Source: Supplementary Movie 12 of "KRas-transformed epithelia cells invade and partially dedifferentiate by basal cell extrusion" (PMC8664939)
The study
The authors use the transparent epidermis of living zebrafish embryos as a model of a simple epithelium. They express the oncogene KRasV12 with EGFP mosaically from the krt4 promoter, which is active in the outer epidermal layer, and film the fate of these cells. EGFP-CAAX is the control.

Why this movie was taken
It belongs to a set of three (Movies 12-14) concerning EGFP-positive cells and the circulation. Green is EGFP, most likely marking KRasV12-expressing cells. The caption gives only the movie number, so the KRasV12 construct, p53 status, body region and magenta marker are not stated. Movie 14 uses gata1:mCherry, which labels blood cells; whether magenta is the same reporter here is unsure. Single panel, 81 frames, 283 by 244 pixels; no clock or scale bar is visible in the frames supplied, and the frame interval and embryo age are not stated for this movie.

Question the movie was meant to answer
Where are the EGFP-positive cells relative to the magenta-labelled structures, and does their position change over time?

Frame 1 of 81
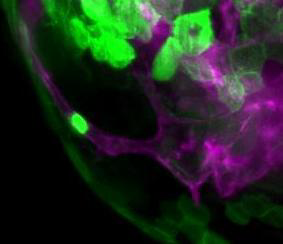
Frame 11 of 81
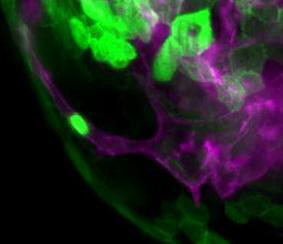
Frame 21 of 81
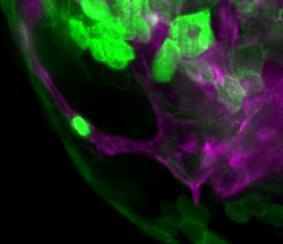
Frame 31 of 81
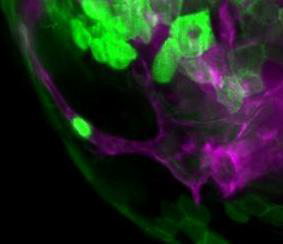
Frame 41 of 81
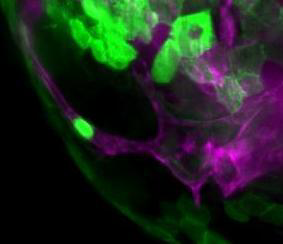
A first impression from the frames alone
The strand is broad on the branch-point side of the cell and narrow beyond it, and the broad part extends when the cell moves on. Before the jump the strand is broad between the branch point and the cell and thin beyond the cell. From frame 60, the stretch the cell passed is wide, with two separate walls, and it stays wider than before to frame 81 although it partly narrows. This is the pattern expected if pressure arrives from the branch point and the cell acts as a movable plug, with an underfilled vessel downstream. It would give the flow direction without seeing flow. Natural taper or a change in imaged depth could contribute.

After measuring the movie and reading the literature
Blood vessel widens when a stuck cell moves
In one zebrafish embryo, a head vessel widened within one frame as a lodged cancer-gene-carrying cell moved on, but it widened on both sides of where the cell had sat, so the movie does not show which way the blood was flowing.

This rests on one event in one embryo, without a flow tracer. Flow direction, pressure and whether the far side was perfused are untested, and widening and release fall in the same frame, so cause and effect cannot be ordered.

A cell carrying the KRasV12 oncogene sits wedged in a head vessel whose wall carries kdrl:mCherry. The first reader saw a broad vessel between the branch point and the cell, a thin one beyond, and a wide one after the cell moved, and inferred pressure from the branch point behind a movable plug.

The widening is real. Beyond the cell, width stays near 9.5-10 px for 59 frames and reaches 14.5 px in the frame in which the cell leaves. All 9 fixed cut-off tests agree, and nothing widens beforehand. Two walls become resolvable, the skin edge does not broaden and local shift is 0.25 px or less, so blur or drift is unlikely, though a depth change is not excluded. Width then falls to 11-12 px within about ten frames.

The first reader missed that the branch side widens too: 6 of 6 segments by half-maximum and 17 of 18 fixed cut-off tests. A bulge near the branch is permanent. Under steady supply, a plug fed from the branch should leave that side unchanged or deflated on release. The cell also creeps about 10 px toward the branch before its jump, although the wide view shows an earlier shift the other way. Only the jump direction favours flow from the branch.

Movie 13 is the same event at lower magnification. It shows the loop changing most at the jump, but only slightly more than at some other frames, with little or no step in trunk, cardinal vein or hindbrain; head-wide movement follows two to six frames later. A neighbouring limb joined at the branch does not widen, so I claim a change in this strand only. In Movie 14, red cells occupy the far side in most frames while another cell is lodged, and that side empties as the cell travels; a lodged cell need not leave the far side empty.

I favour refilling of an obstructed strand (45%), over a local pressure rise that freed the cell (25%), the original plug (15%) and depth or movement (10%).

The paper reports that such cells are stuck and impede flow (Fig. 3), not this calibre step in what I read. The nearest known work shows bead-obstructed zebrafish brain vessels losing diameter. What remains new is a single re-widening on both sides as the obstacle moves.

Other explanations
1. A local pressure or flow rise widened the strand and freed the cell (about 25%). For: both sides widen; branch/right vessel mass changes in the same frame (z 11.9). Against: no earlier widening. Order untestable here.
2. Movable plug with pressure from the branch point and an underfilled far side, as proposed (about 15%). For: jump direction; far stretch gains most. Against: branch side also widens, whereas steady supply predicts no change or deflation there; the cell creeps the wrong way in frames 1-59; re-narrowing after it lodges further on. Dextran or red-cell test cannot be run.
3. Depth, focus or embryo movement (about 10%). For: head-wide movement follows at Movie 13 frames 161-165; Movie 12 bottom skin region shows some magenta change at frame 60 (z 3.9); integrated magenta on the branch side drops at frame 60 (e.g. 944 to 781). Against: skin edge not broader, local shift 0.25 px or less, walls resolve rather than blur.
4. Natural taper: explains part of the static contrast (the bulge persists), not the step.
5. Whole-body circulation surge (about 5%): no step in trunk, cardinal vein or hindbrain at 159.

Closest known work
NEAREST: PMC3419171 (opened, passages): zebrafish midbrain vessels severely obstructed by beads lost diameter and were pruned (7 of 7); unobstructed ones were not. Same: intravascular obstacle and reduced calibre. Left as new: a one-frame re-widening, on both sides, when the obstacle (here the embryo's own KRasV12 cell) moves, in one event.
PMC12431238 (opened, passages): infected zebrafish brain vessels with stagnant red cells are wider; differs: bacteria, widening with occlusion.
PMC5747476 (opened, passages): red cells transiently occlude fine vessels with pressure feedback; no wall step in passages read.
PMC8222393 (opened, passages): arrested tumour cells and endothelial remodelling; not calibre on release.
PMC3795766 (opened, passages): lumen collapse during cranial vessel pruning; no lodged cell.

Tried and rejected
MEASUREMENTS AGAINST OR MIXED.
- Narrowing during the block is patchy, so it is not used as support: s60-90 10.8 to 9.5, s150-160 16.4 to 14.7, s160-170 14.2 to 12.2, but s30-60 9.4 to 9.7, s116-124 14.0 to 13.9, s132-140 18.1 to 17.9; at fixed cut-offs the far stretch is nearly flat.
- Creep toward the branch is not the whole history: in Movie 13 the cell shifts about 2 wide-view px the other way between frames 31 and 71, not corrected for tissue movement, which was large near frames 39-51.
- Right limb shows no width change, although the difference image has a faint rim there.
- One branch-side cut-off test falls by 2 px.
METHOD FAILURES. First centreline lay 4-11 px off, replaced in a check. Contiguous half-maximum width broke on the branch side after frame 60 as the walls separated; outer-edge width and fixed cut-offs used instead. The 'lower spur' control was too noisy (SD 1.9) and narrowed. Windowed differences suggested a head-wide step; single-frame differences put that later (161-165). Movie 13 rejected as a repeat.
Movie 14: far-segment red-cell signal 11-135 while the cell sits, 0-18 at frames 31-38 as it travels, then refills.

